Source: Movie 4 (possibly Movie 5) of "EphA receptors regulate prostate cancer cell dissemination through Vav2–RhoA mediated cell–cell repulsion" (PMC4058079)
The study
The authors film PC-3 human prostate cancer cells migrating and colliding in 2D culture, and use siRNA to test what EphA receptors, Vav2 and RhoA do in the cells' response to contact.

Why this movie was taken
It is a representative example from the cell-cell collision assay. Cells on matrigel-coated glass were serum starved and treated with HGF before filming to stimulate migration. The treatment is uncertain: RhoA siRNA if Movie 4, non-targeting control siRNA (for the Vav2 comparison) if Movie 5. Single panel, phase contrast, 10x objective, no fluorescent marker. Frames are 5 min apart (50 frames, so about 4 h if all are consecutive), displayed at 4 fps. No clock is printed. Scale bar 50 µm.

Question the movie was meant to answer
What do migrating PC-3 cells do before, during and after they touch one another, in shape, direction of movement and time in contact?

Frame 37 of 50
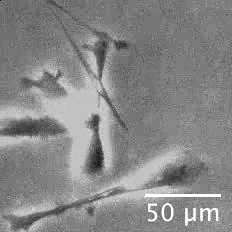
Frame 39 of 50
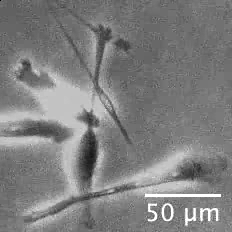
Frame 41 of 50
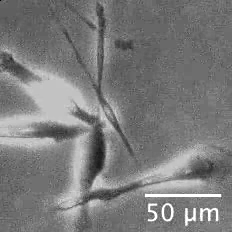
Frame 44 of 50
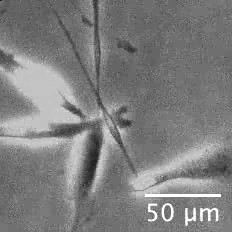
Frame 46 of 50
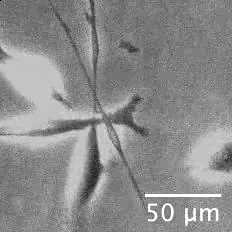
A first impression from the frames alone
A process loses its leading club when another cell crosses it, and the club stays behind as a dark fragment of several micrometres. Seen: the club and shaft are continuous until the lobe reaches them. The shaft thins, and by frames 39-40 a gap isolates the club. From then to the end, about 50 min, the club stays dark, almost stationary and only slightly reshaped. Known: migrating cells can leave membrane at their rear, such as migrasomes or torn tails. Here the lost part was the advancing end of a process, and the loss coincides with a crossing. Inference: firm adhesion under the club and a weak, thin shaft let a crossing cell's traction sever it. If common, contact without repulsion would cost cells their tips and leave signalling-competent fragments on the matrix.

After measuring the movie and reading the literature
Crossed cell process loses its tip
In one film of RhoA-depleted prostate cancer cells, one thin cell arm lost its club-shaped tip within about 15-25 minutes of another cell growing across its neck, and the tip then lay almost still on the surface for the last 50 minutes; whether the crossing caused the loss is not shown.

What is missing comes first. The causal claim needs a rate of tip loss in lone against crossed processes, and a label for each cell; neither can be had from these films. The count is one tip lost, in one of about four crossings in this movie, and none in five other movies viewed mostly as sampled frames.

The movie is the RhoA siRNA example: the stills in Fig. 2A, RhoA row, show this field. A cell lying off the upper left extends a long process into view. Its tip is a small lamella in frames 1-8, then a dark club that advances about 44 um between frames 10 and 37. The first reader was right that this is an advancing end, although its cell body is never followed.

At frames 35-36 a lobe of another cell grows over the club's neck. In frames 37-39 they are still joined, with bridge contrast 17-32 against a null maximum below 7. From frame 40 no bridge stands clearly above noise, apart from marginal values at frames 42-43, and the average of frames 45-50 equals the null. The test finds a faint thread elsewhere with little margin, so a finer tether is not excluded. The resting place was empty through frame 35. Afterwards the piece moves less than about 5 um and shortens from about 13 to 10 um, with area from about 65 to 56 um2 and no protrusion. The observation is confirmed, with the gap first clear at frame 40.

The explanation is open. The shaft was as thin at frame 21 as just before contact, so contact did not thin it. The shaft also vanishes on the parent's side, leaving a stub on the crossing cell that merges with it by frames 47-48. That suits hooking and dragging, but also a process already failing. The tip's last move began just before visible contact. Three other overlaps in the field, one lasting some 30 frames, cut nothing. Rho loss impairs tail retraction in monocytes and macrophages; its part here is unproven.

In control Movie 3 a long tail that had touched a neighbour withdraws cleanly, and a dark body on the substrate predates the cell's arrival. In blebbistatin Movie 12 a protrusion looks cut off with no crosser nearby, then shrinks away, a warning that apparent isolation in phase contrast need not be severing.

In what I read and viewed, the paper does not report the event; its last still precedes it. Membrane left by migrating cells is well known. What remains new is an advancing tip, lost at a crossing, once: a real but small anecdote.

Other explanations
(a) Rupture of a stretched, already failing process, with the crossing coincidental: about 35%. For: shaft thin well before contact, proximal shaft also lost, RhoA knockdown, three other crossings cut nothing. Against: timing and place of the break.
(b) Still joined by a thread below phase-contrast resolution: about 15%, overlapping the other readings. For: modest sensitivity, marginal scores at f42-43. Against: averaged f45-50 at null, no return or advance in 50 min.
(c) The fragment is partly or wholly a prong of the crossing cell left behind: about 10%. For: lobe and club merge in f35-36. Against: the club tip's positions are nearly continuous (119, 115, then 130 px), whereas the lobe's own right prong lies about 20 px lower in f34-35.
(d) Debris already present or drifting in: under 3%; the spot was empty and the club is traced to frames 1-8.
(e) Codec or splice artefact: under 3%; the brightness jump is at f24, well before the event, and the fragment persists 11 or more frames.

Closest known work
Nearest opened: PMC7617726, migrasome review: retraction fibres break and leave adherent membrane bodies for hours; broken fibres give retractosomes. Same: adherent membrane left on substrate. Differs, and what is left as new: the piece is the 10-13 um advancing tip of a process, not a body on a rear fibre about 100 nm thick, and the loss coincides with a crossing by another cell; one event.
PMC4848558 (opened, passages only): Rho needed for tail retraction in monocytes/macrophages. Same: process retention after Rho loss. Differs: no severed tip in the passages read.
PMC4484459 (not opened, abstract): large oncosomes, 1-10 um, from prostate cancer cells. Same: tumour type and size range. Differs: shed from blebs, not at crossings.
PMC8448080 (not opened, abstract): protrusions as platforms for vesicle shedding.
Seven searches found no paper on one cell severing another's leading tip; a word search of titles and abstracts is weak evidence of absence. Tearing of adherent fibroblast tails is recalled from memory, not checked.

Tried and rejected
First gap test gave bridge scores above most nulls even with a wide gap, probably from the crossing cell's halo and club edges; replaced by an interior, locally detrended test. Shaft darkness at fixed x=15-25, or a fixed distance behind the tip, was rejected because the shaft slides out of those windows; replaced by a check, itself noisy. The control Movie 3 dark body looked like a leg tip left at f12, but is present in f1-4 before the leg reaches it; its thresholded area is about 140 px at f2, 200 px at f13-20 and 175 px later, so added material is not excluded, but it is not counted as a shed tip. The isolated protrusion in blebbistatin Movie 12 (235 px at f13, 53 px at f17, gone by about f19) is hidden by halo at its base and may be reeled in, so it is not counted as severed.

